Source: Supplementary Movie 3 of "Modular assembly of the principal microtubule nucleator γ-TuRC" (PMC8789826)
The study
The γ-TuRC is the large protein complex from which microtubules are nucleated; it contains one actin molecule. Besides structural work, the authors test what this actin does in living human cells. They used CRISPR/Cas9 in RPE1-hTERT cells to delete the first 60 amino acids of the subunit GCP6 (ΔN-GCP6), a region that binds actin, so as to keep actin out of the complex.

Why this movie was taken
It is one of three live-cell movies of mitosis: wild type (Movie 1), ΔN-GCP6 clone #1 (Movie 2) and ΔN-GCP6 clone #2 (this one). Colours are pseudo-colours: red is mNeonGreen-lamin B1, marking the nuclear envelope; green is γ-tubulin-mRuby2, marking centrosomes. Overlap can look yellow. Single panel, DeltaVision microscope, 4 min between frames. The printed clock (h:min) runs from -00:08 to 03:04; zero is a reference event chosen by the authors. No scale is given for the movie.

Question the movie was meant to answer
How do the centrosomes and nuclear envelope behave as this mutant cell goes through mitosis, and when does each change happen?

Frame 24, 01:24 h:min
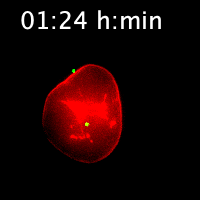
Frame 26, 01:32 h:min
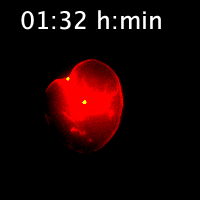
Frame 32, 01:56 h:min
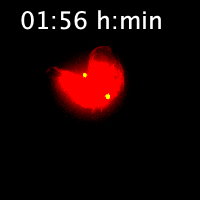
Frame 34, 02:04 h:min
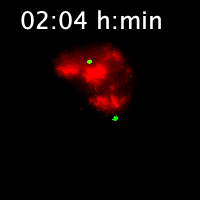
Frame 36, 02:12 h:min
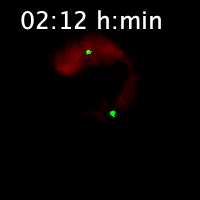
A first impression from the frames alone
A local lamina gap opens about 28 min before the nuclear outline collapses, then seems to close. Seen: the rim is interrupted at 01:28 and fragmentary at 01:32-01:44. A thin rounded lobe rim is traceable again by 01:48-01:52, and wholesale collapse comes at 01:56. The nuclear outline keeps shrinking over the same interval. Known: in many human cells a prophase lamina tear is followed by envelope breakdown within minutes. Inference: this could be a tear that stalls and is repaired or bridged, a lamin-poor bulge, or the rim tilting out of focus. If membrane ruptured here, nuclear and cytoplasmic contents mixed long before the lamina was lost, and breakdown would be a two-step event.

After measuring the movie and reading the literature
Local gap in nuclear shell precedes collapse
In one mutant human cell entering division (1 of 3 cells filmed), a piece of the protein shell lining the nucleus vanishes from view about 28 minutes before the shell collapses and a rim is visible there again later, but whether the shell tore, healed or only left focus cannot be told.

What cannot be tested comes first. Lamin B1 and gamma-tubulin report neither membrane rupture, leakage nor microtubule pulling, and the movie has no depth information. The wider claims (mixing of contents, two-step breakdown, repair) are therefore untested here.

What is seen, in 1 of 3 cells: at 88 min a stretch of rim on the left flank drops to zero. In the same frame the neighbouring lower rim rises from 49 to 66 and the interior behind the gap from 56 to 71. Fragments lie displaced at 92-96 min, and the longest flank gap grows from 16 degrees at 84 min to 66 at 96 min. Wholesale collapse comes at 116-120 min. The 28 min lag from first clear gap to collapse is right.

Is it a hole? Uniform dimming is excluded by the sham test: subtracting enough light to make such a gap erases the lower rim, which in reality brightened. Local defocus is not excluded: mild blur gives gaps of similar size, the flank had been fading for about 30 min, and small gaps were already present at 76-84 min. The paper's figure also shows a halo that the movie clips to black.

Does it close? A rim is visible again on the left flank by 108-112 min, at about its pre-gap brightness. I earlier read the bottom as still open. A planted rim of 20-30 grey levels is not recovered there under the late haze, so that negative counts for nothing and I withdraw it. Reappearance fits a return to focus, a retracting sheet or repair. The outline loses 29% of its area meanwhile, which fits contraction, rounding or deflation.

I put a real, slowly spreading lamina opening at 0.45, local dimming or focus at 0.37, true repair at 0.1 and an intact bulge at 0.08.

The lag is absent from both other movies: the wild-type cell goes in about 4-8 min, the clone 1 cell in 8-12 min. One of two mutant cells gives no genotype claim, though both clones nucleate fewer microtubules.

The paper reports total mitotic duration only; Fig. 5d shows no frame from the interval and Supplementary Fig. 13 has no lamin images. Lamina fragmentation before dispersal is known in DT40 cells over roughly 5-10 min, and microtubule tearing is the accepted route. What is left as new is one long lag in one cell, worth scoring in the authors' 83 filmed cells.

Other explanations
1) Flank tilts, dims or leaves the imaged depth, with clipping, and no true opening: 0.37. FOR: gradual prior dimming; blur sham; reappearance as a sharp arc at frames 30-31; Fig. 5d shows a halo the movie clips away; z sampling and projection were not found in the text. AGAINST: lower adjacent rim sharpens in the same frame; displaced fragments.
2) Stalled tear, truly repaired or bridged: 0.1. FOR: left arc returns. AGAINST: no repair marker; a focus change or retracting sheet would look the same.
3) Lamin-poor bulge with intact membrane: 0.08. FOR: rim fragment outside a dark strip at frame 26. AGAINST: no stable bulge, outline shrinks. Untestable without a membrane marker.
4) Consequence of the GCP6 deletion: count speaks against a general effect (1 of 2 mutant cells); not testable.

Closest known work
Nearest opened: PMC8823707: in DT40 cells lamin B1 is continuous, then fragmented in most cells by 15 min and diffuse from 20 min, and nuclear barrier loss precedes fragmentation. Same: fragmentation before dispersal. Differs: chicken cells, population timing, about 5-10 min. PMC7028370 (opened): says somatic mammalian NEBD is partial permeabilisation then sudden rupture by microtubule lamina tearing; its own data are starfish oocytes. PMC8014196 (opened): review of mitotic entry citing the same. PMC8928808 (opened): lamin B1 thins at high curvature and may rupture; interphase. PMC5974750 (abstract only): NE torn by dynein and microtubules. Beaudouin 2002 and Salina 2002: not opened, known through these. Left as new: only a 28 min lag in 1 cell, if the opening is real; no such lag found in 10 keyword searches.

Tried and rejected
Withdrawn: 'bottom stays open' (planted-rim control failed). Withdrawn: the rising total of missing outline as evidence against closing, since frames 29-31 are inflated by haze. Rejected: absolute grey threshold as main rim measure (lower pole below it already at 44-52 min). Segmentation at threshold 15 crashed. Clone 1 area series unusable where a neighbour merges. Wild-type ridge measure has a 66-82 deg baseline from its notch, so its timing also rests on viewing. Baseline misses in clone 2: 24 deg at frames 1 and 6. Dultz 2008 could not be opened.

